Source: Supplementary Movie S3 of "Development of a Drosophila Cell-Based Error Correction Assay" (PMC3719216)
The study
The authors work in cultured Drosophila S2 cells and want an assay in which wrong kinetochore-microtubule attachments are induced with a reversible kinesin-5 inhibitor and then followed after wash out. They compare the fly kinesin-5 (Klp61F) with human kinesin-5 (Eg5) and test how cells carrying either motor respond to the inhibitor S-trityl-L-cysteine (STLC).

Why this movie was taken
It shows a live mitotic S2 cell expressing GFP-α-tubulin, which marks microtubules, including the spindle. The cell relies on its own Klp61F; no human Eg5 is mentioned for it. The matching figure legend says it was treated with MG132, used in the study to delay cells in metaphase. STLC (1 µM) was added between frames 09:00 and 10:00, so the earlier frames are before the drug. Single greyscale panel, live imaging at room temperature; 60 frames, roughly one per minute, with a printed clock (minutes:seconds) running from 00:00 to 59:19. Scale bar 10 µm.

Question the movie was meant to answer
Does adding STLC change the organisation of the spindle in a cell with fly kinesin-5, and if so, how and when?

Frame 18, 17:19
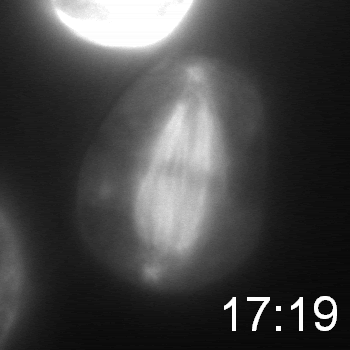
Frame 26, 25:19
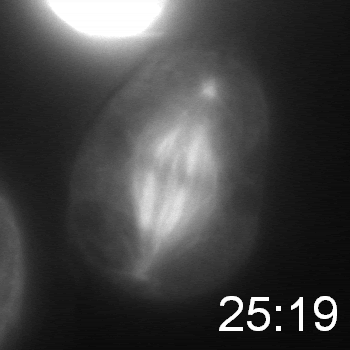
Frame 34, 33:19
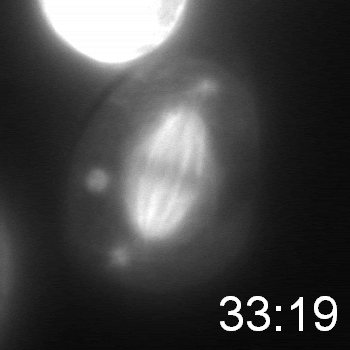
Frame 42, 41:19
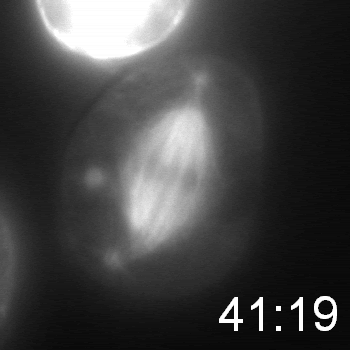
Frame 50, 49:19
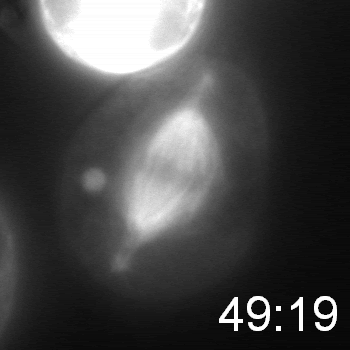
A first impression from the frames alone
The centrosome axis turns first and the fibre array follows about 10-15 minutes later. Seen: around 17:19 the centrosome line and the fibre array are nearly parallel. By 28:19-33:19 the centrosomes are offset to opposite sides of the array, giving an S-shaped spindle with a skew of roughly 12-18 degrees by eye. The centrosome line then hardly turns further, while the array rotates toward it and is nearly aligned by about 45:19. Inference: cortical pulling on astral microtubules may turn the centrosomes, and the thin bridges then pass a weak, delayed torque to the chromosome-bearing array, so the tether acts as a slow viscoelastic coupling. The notes describe the overall turn but not this lead and lag. Focus or tilt changes near 26:19-28:19 could affect the start of the sequence, but focus looks fairly steady during the realignment.

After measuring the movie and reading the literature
Spindle ends turn before the spindle fibres
In one of two comparable arrested fly cells, the line joining the two centrosomes swung about 13 degrees while the long axis of the spindle fibres stayed put, and the fibre axis swung a similar amount roughly 10-25 minutes later; the chromosome band did not show the same delay, so what links the two turns is unknown.

What cannot be decided comes first. This is one event in one cell, a single focal plane, with no drug-free control and no perturbation of the links or motors. The only other cell with a large skew, in S4, shows the opposite order of opening. The cause is therefore untested, and the tests I could run do not favour the proposed one.

A metaphase spindle is usually treated as one rod. Here the fibre array shortens, gaps open, and only thin bridges join it to the centrosomes. I tracked the centrosomes and measured the array by outline, fibre texture and image registration. The first reader's sequence is there. At frames 15-18 the axes differ by under 3 degrees. By 28-33 the centrosome line is at 25 degrees and the array at 10. By 45-50 they are at 24 and 23. At matched focus the centrosomes turn 13.4 degrees while the array turns 0.9; then the centrosomes change by -0.6 and the array turns 12.6. The lag is 15 minutes, interval 10-26. Up to 8-9 degrees of the first turn may be bulk rotation, judged from one cytoplasmic spot.

The proposed delayed torque on the chromosome-bearing array fares poorly. The chromosome band, measured with a known-rotation control, turned early to about 22 degrees, then fluctuated, with a net change near 1 degree while the array axis turned 13. The array may therefore have been reshaped or sheared rather than turned as a block. Turning rate follows skew only weakly (circular-shift p 0.07 and 0.11), and the strongest rate correlations are negative. After frame 15 a lag model ties with a straight line. Independent random walks reproduce the lag in 14% of trials and the open-and-close pattern in about 10%.

None of five other movies repeats the centrosome-first order. S4 opens its skew by array movement and closes it by both axes, with a poorly focused centrosome. S2 has gaps but little skew. S1, S5 and S6 cannot test it.

The source paper prints this cell in Figure 3A, where the S-shape is visible, but discusses only the absence of collapse. Detached centrosomes that move apart from the spindle are known, nearest in the Asp review PMC10047693. What is left as new is one measured time course of skew opening and closing. Z-stacks of many arrested cells with chromosome and centrosome markers would show whether the order is common; cutting a bridge would test cause.

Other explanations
1. Independent movement of two loosely joined parts (about 25%). For: 10-14% surrogate rates, S4, stepped turning. Against: array settles at the centrosome line.
2. Delayed viscoelastic torque through the bridges, as the first reader proposed (about 12%). For: sequence; weak positive skew-rate relation; over frames 1-60 a lag model (tau 13.8 min) fits a little better than a quadratic (2.5 vs 2.8). Against: chromosome band, lag model after frame 15, S4.
3. Both follow changing cell shape or the bright neighbour touching from frame 12 (about 10%). Not measurable: the outline fit failed once the neighbour arrived.
4. A bent spindle rolling about the centrosome line (about 5%). End sharpness (1.2-1.3%) and array length (141-145 px) are steady in frames 28-50, but a 15 deg tilt would shorten it only about 3%, so not excluded.
5. Focus change (about 3%): matched-focus windows keep the result.
6. Stage or whole-cell rotation as the whole cause: rejected for the later array turn, since the centrosome line changed -0.6 and the spot about 2-3 deg; it may explain much of the first turn.
STLC is not needed for misalignment: a -9 deg skew existed at frames 6-9, before the drug. No drug-free control movie of this kind exists.

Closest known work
Nearest opened: PMC10047693 (passages read), a review. Same: in asp mutants and Asp-depleted S2 cells centrosomes detach from the poles, and in asp neuroblasts can move randomly; Mud loss gives detachment and misorientation in notum. Differs: mutants; no paired axis angles or later realignment in the passages read. Left as new: one measured time course, in a cell with no stated depletion, of skew opening and closing.
PMC4802056 (passages read): CEP215-HSET and, in flies, Ncd hold centrosomes to poles; cytochalasin D reduces detachment. Same: outside forces on the link. Differs: no rotation sequence in the passages read.
PMC3254608 (passages read): Pins-Mud-dynein orientation in S2 cells, using either the spindle or the pole-pole vector. Differs: no comparison of the two.
PMC3080273 (passages read): S2 spindles less centrosome-dependent; no skew.
PMC4958339, PMC3983083: not opened, search openings only.

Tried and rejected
My first dark-band measure was set aside as too noisy in the earlier draft. A second method with a known-rotation control gave similar means, so it now counts as evidence against rigid delayed rotation; it stays noisy at small radii (SD up to 35 deg) and in frames 10-14. Cell-outline ellipse: failed after the neighbour arrived. Automatic spot tracking drifted and was redone from hand seeds. Low-pass lag model, rate cross-correlation and surrogates: no proof of coupling. Pre-drug frames 1-20: best lag correlation only 0.57 at the edge of the lags tried. The earlier statement that the S4 centrosome line mostly stayed at 26-34 was too kind: it fell to 22-24 at frames 12-13 and 19-20. Ten searches of open titles and abstracts found no description of such a sequence.

